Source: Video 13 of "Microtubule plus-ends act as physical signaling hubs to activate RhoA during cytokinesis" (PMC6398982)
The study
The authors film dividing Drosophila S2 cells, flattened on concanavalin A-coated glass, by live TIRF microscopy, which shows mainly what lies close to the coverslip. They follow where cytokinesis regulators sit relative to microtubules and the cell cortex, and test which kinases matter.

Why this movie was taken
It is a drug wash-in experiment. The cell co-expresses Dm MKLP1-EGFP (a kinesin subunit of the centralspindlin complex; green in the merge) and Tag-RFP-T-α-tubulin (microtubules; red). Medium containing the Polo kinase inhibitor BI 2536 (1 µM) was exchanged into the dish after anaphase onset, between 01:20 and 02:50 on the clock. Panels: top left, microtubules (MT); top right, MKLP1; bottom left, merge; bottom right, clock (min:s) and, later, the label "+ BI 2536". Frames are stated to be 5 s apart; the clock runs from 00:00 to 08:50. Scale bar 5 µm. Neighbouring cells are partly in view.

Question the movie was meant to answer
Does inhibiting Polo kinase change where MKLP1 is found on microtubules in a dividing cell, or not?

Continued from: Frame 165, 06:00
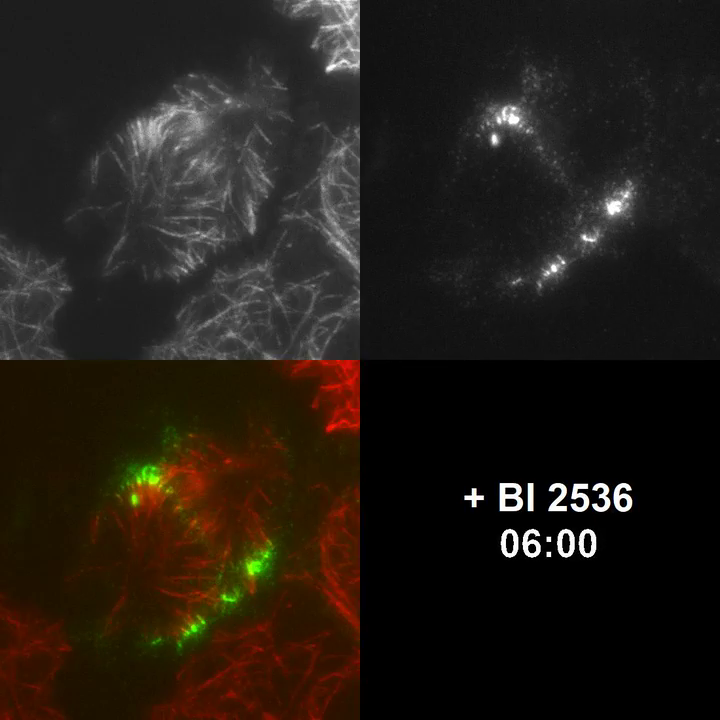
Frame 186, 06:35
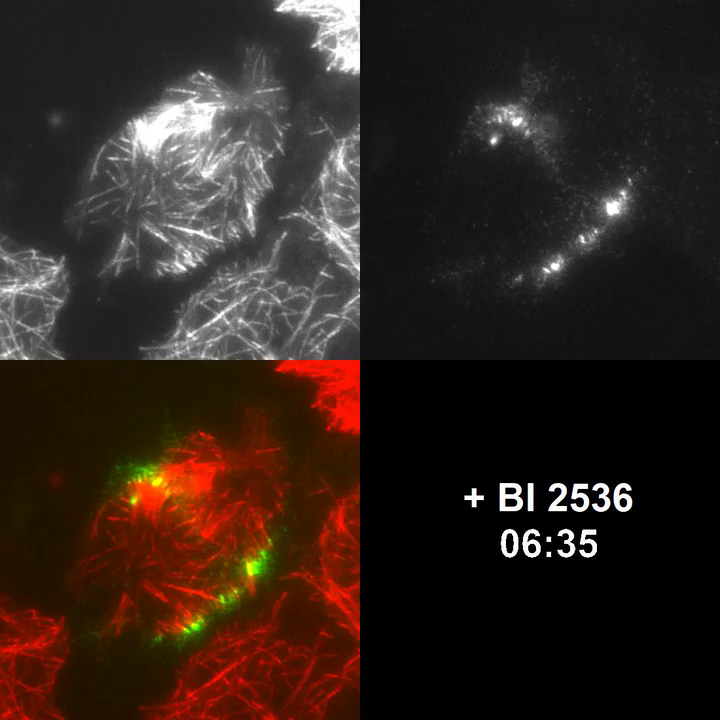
The cell is growing astral microtubules toward both poles while centralspindlin stays at the equator in BI 2536. Beyond the upper pole, a brush of microtubules is visible by 06:20-06:30, while tubulin is dim in every cell, so it grew or entered the TIRF field. More fine microtubules also radiate from the polar side of the lower aster. None of these carries an obvious MKLP1 cap, extending the equatorial bias to new ends at both poles.

MKLP1 clusters on the flank nearer the neighbours largely persist. On the opposite flank, the compact cluster loosens from about 06:20 into a broader arc: its peak falls but the flank's total MKLP1 does not, so this is spreading rather than loss. Bundling or end turnover could explain it. Inward of the arc, over dense microtubules, a haze of MKLP1 begins to take a rounded form by 06:35. At least 3 min 45 s after exchange, equatorial MKLP1 persists, without a clear furrow.

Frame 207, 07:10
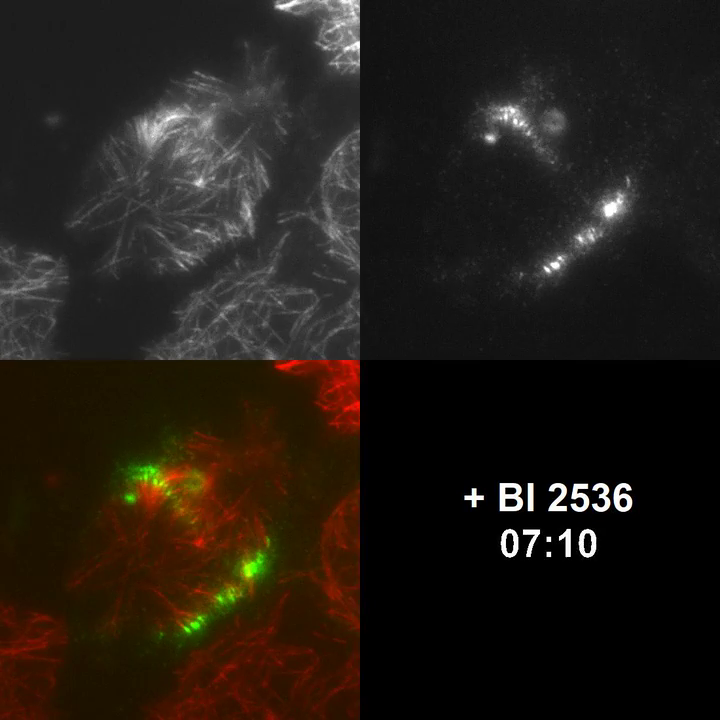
The cell is organising equatorial centralspindlin into rows of short, roughly parallel streaks in BI 2536, not shedding it. On the flank away from the neighbours, the loosened MKLP1 arc of 06:35 resolves into a comb curving inward toward the midzone, already developing by 07:00. The neighbour-facing flank keeps its main cluster and streaks along the lower aster's brush, but the puncta at that row's far end, nearest the lower pole, fade. Such streaks fit MKLP1 on the terminal stretches of many microtubules, perhaps bundled.

A long microtubule or bundle reaches the polar margin of the lower aster without an obvious cap, preserving the equatorial bias. Beside the comb, the rounded MKLP1 structure is a hollow ring about 2.5 µm across at 06:50 and tighter and brighter by 07:10. A membrane compartment or a re-forming nucleus could look like this, but a nucleus should be expanding at this stage. At least 4 min 20 s after exchange, equatorial tip localisation still shows no requirement for continuing Polo activity, provided it is inhibited. No clear furrow is evident.

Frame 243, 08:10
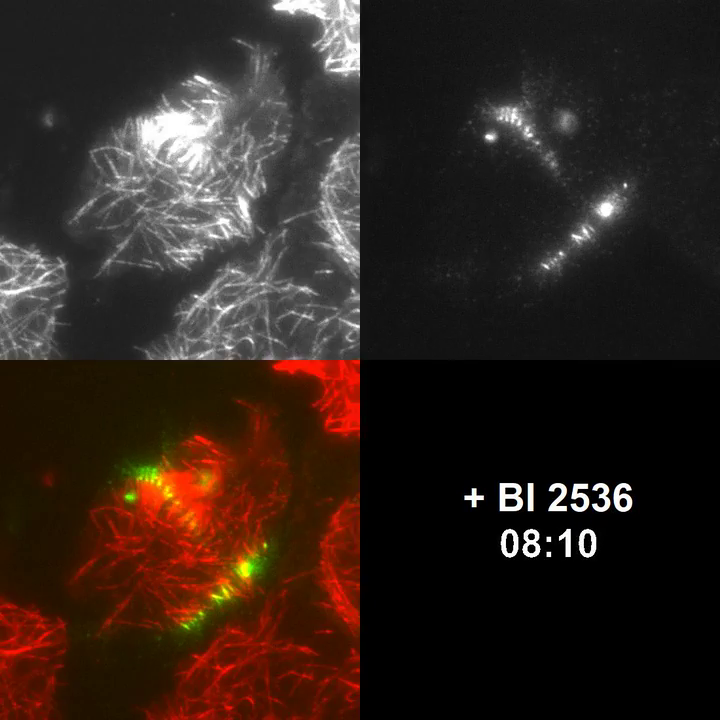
The cell keeps centralspindlin in ordered equatorial rows in BI 2536 while its microtubules grow into a denser, more crossed array. On the flank away from the neighbours, the MKLP1 comb persists and its inner end strengthens as a line of short streaks running toward the midzone, where tubulin is densest. On the neighbour-facing flank, the main cluster and the streaks beside it hold, but the part of the row nearest the lower pole loses much of its MKLP1. The row thus draws in toward the equator, continuing the retreat from polar ends.

Away from the equator, longer, bent microtubules cross the lower aster and extend beyond the upper pole without obvious MKLP1 caps. This may be the start of a return to an interphase-like array. The rounded MKLP1 structure fills in and brightens without enlarging, which makes a re-forming nucleus less likely.

At least 5 min 20 s after the exchange, general slow loss of equatorial MKLP1 looks unlikely, provided Polo is inhibited. The cell's width at the equator has not changed, so no furrow has formed. That alone says little about Polo–Pebble signalling, since basal furrowing need not be visible this early.

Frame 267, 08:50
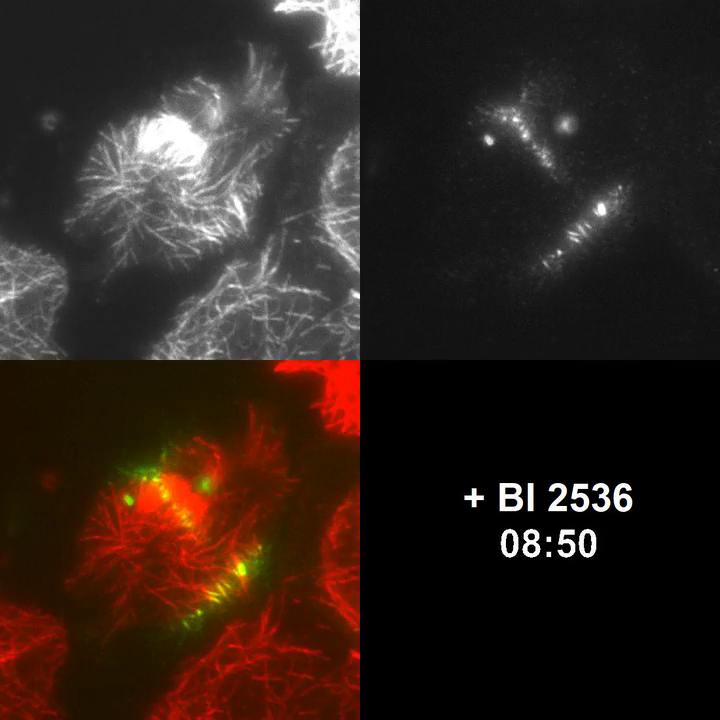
The cell still holds centralspindlin on equatorial microtubules at the end of the movie, at least 6 min after BI 2536 went in, while its lower aster reorganises. From about 08:30 the crossed, bent microtubules give way to a more radial array, and the long bundle at the polar margin shortens or leaves the TIRF field. This weakens my 08:10 suggestion of a return to an interphase-like array.

MKLP1 keeps both rows: streaks along the neighbour-facing flank, now drawn in from its lower-pole end, and a punctate line toward the midzone on the other. In the last 15 s the margin clusters dim together, while the midzone row stays comparatively bright and the rounded structure remains strong. A small change of imaging depth would do this, though the start of some loss cannot be excluded. Polar ends still lack obvious caps.

The movie's answer is therefore that inhibiting Polo after anaphase onset does not stop MKLP1 staying on equatorial plus ends or the midzone, or leaving polar ends, provided the drug acted. It does not test initial loading. No clear furrow forms, but an untreated cell filmed in this study also shows none in the basal plane at a similar time, so this is not evidence of lost Polo–Pebble signalling.

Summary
As an S2 cell exits metaphase, falling Cdk1 activity normally lets centralspindlin bind microtubules, move toward plus ends and, with Pebble/Ect2, promote Rho activation. Here MKLP1 is scattered over the basal surface at 00:00 while microtubules form a compact spindle. The first capped ends appear at 00:15-00:20, and by 01:00 MKLP1 caps astral plus ends around much of the periphery. When filming resumes after the unfilmed exchange, the scattered pool is depleted and MKLP1 is biased to two equatorial flanks joined by a faint midzone row, though polar ends still carry clear caps.

In BI 2536, those polar caps fade, to about a sixth of their 02:50 signal by 05:25, even where microtubule ends remain. Equatorial signal stays within about 6% until 07:55. The neighbour-facing flank tightens by 06:00 and the opposite flank forms a comb of streaks by 07:10. The neighbour-facing row then shortens from about 15 to 11 µm as its end nearest the lower pole empties. At 08:50 both rows remain and no furrow has formed.

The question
Polo inhibition after anaphase onset did not displace MKLP1 from equatorial plus ends or the midzone. Compared with the tip caps at 01:00–01:20, MKLP1 still marks terminal microtubule stretches at 03:45, 04:35, 06:00 and 08:50, the last at least 6 min after exchange. The pattern did change: polar ends lost MKLP1. Untreated S2 cells do the same (PMC6784142), and an untreated cell in this study keeps some polar caps until about 07:40–08:00, so this is probably normal patterning, proceeding at least as early in the drug.

This movie has no readout of Polo inhibition, but companion movies help. Under the same drug, the active-Rho reporter largely fades from the cortex while MKLP1 stays; blocking Aurora B instead empties MKLP1 tips within about 3 min of filming in the drug. The movie does not test initial loading. Tubulin brightness flickers, but MKLP1 does not follow it. Equatorial MKLP1 dims by about a quarter between 07:55 and 08:50, mainly at the receding row end and, in the last 15 s, across the margin; a depth change may explain the latter. The missing furrow is not informative, because the untreated cell also shows no clear basal furrow at 08:20.

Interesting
1. Polar plus ends lose MKLP1 while equatorial ends keep it, between 03:25 and 05:25, and new polar microtubules lack obvious caps. Because microtubules often remain where caps vanish, end loss alone cannot explain it. Local Aurora B activity, an opposing phosphatase or longer-lived equatorial ends could. I am sure of the pattern, not the cause. Test with an EB1 marker, MKLP1 photobleaching and local Aurora B or PP1 perturbation.

2. Tubulin becomes very dense beside the flank away from the neighbours, from about 03:30 to 06:50, before the comb extends inward over it. Centralspindlin may be bundling midzone microtubules, or the midzone may have moved nearer the coverslip. I am fairly sure the density is real, since neighbours do not share it. Confocal stacks with Feo/PRC1 labelling would separate these.

3. A rounded MKLP1 structure takes shape at 06:35–06:50 as a hollow ring about 2.5 µm across beside the comb, then fills in, brightens and becomes more compact by 08:50. Shrinking argues against a re-forming nucleus; a membrane compartment, an aggregate or an object settling toward the coverslip fits better. I have low confidence in any identity. Histone, lamin and membrane markers would test these.

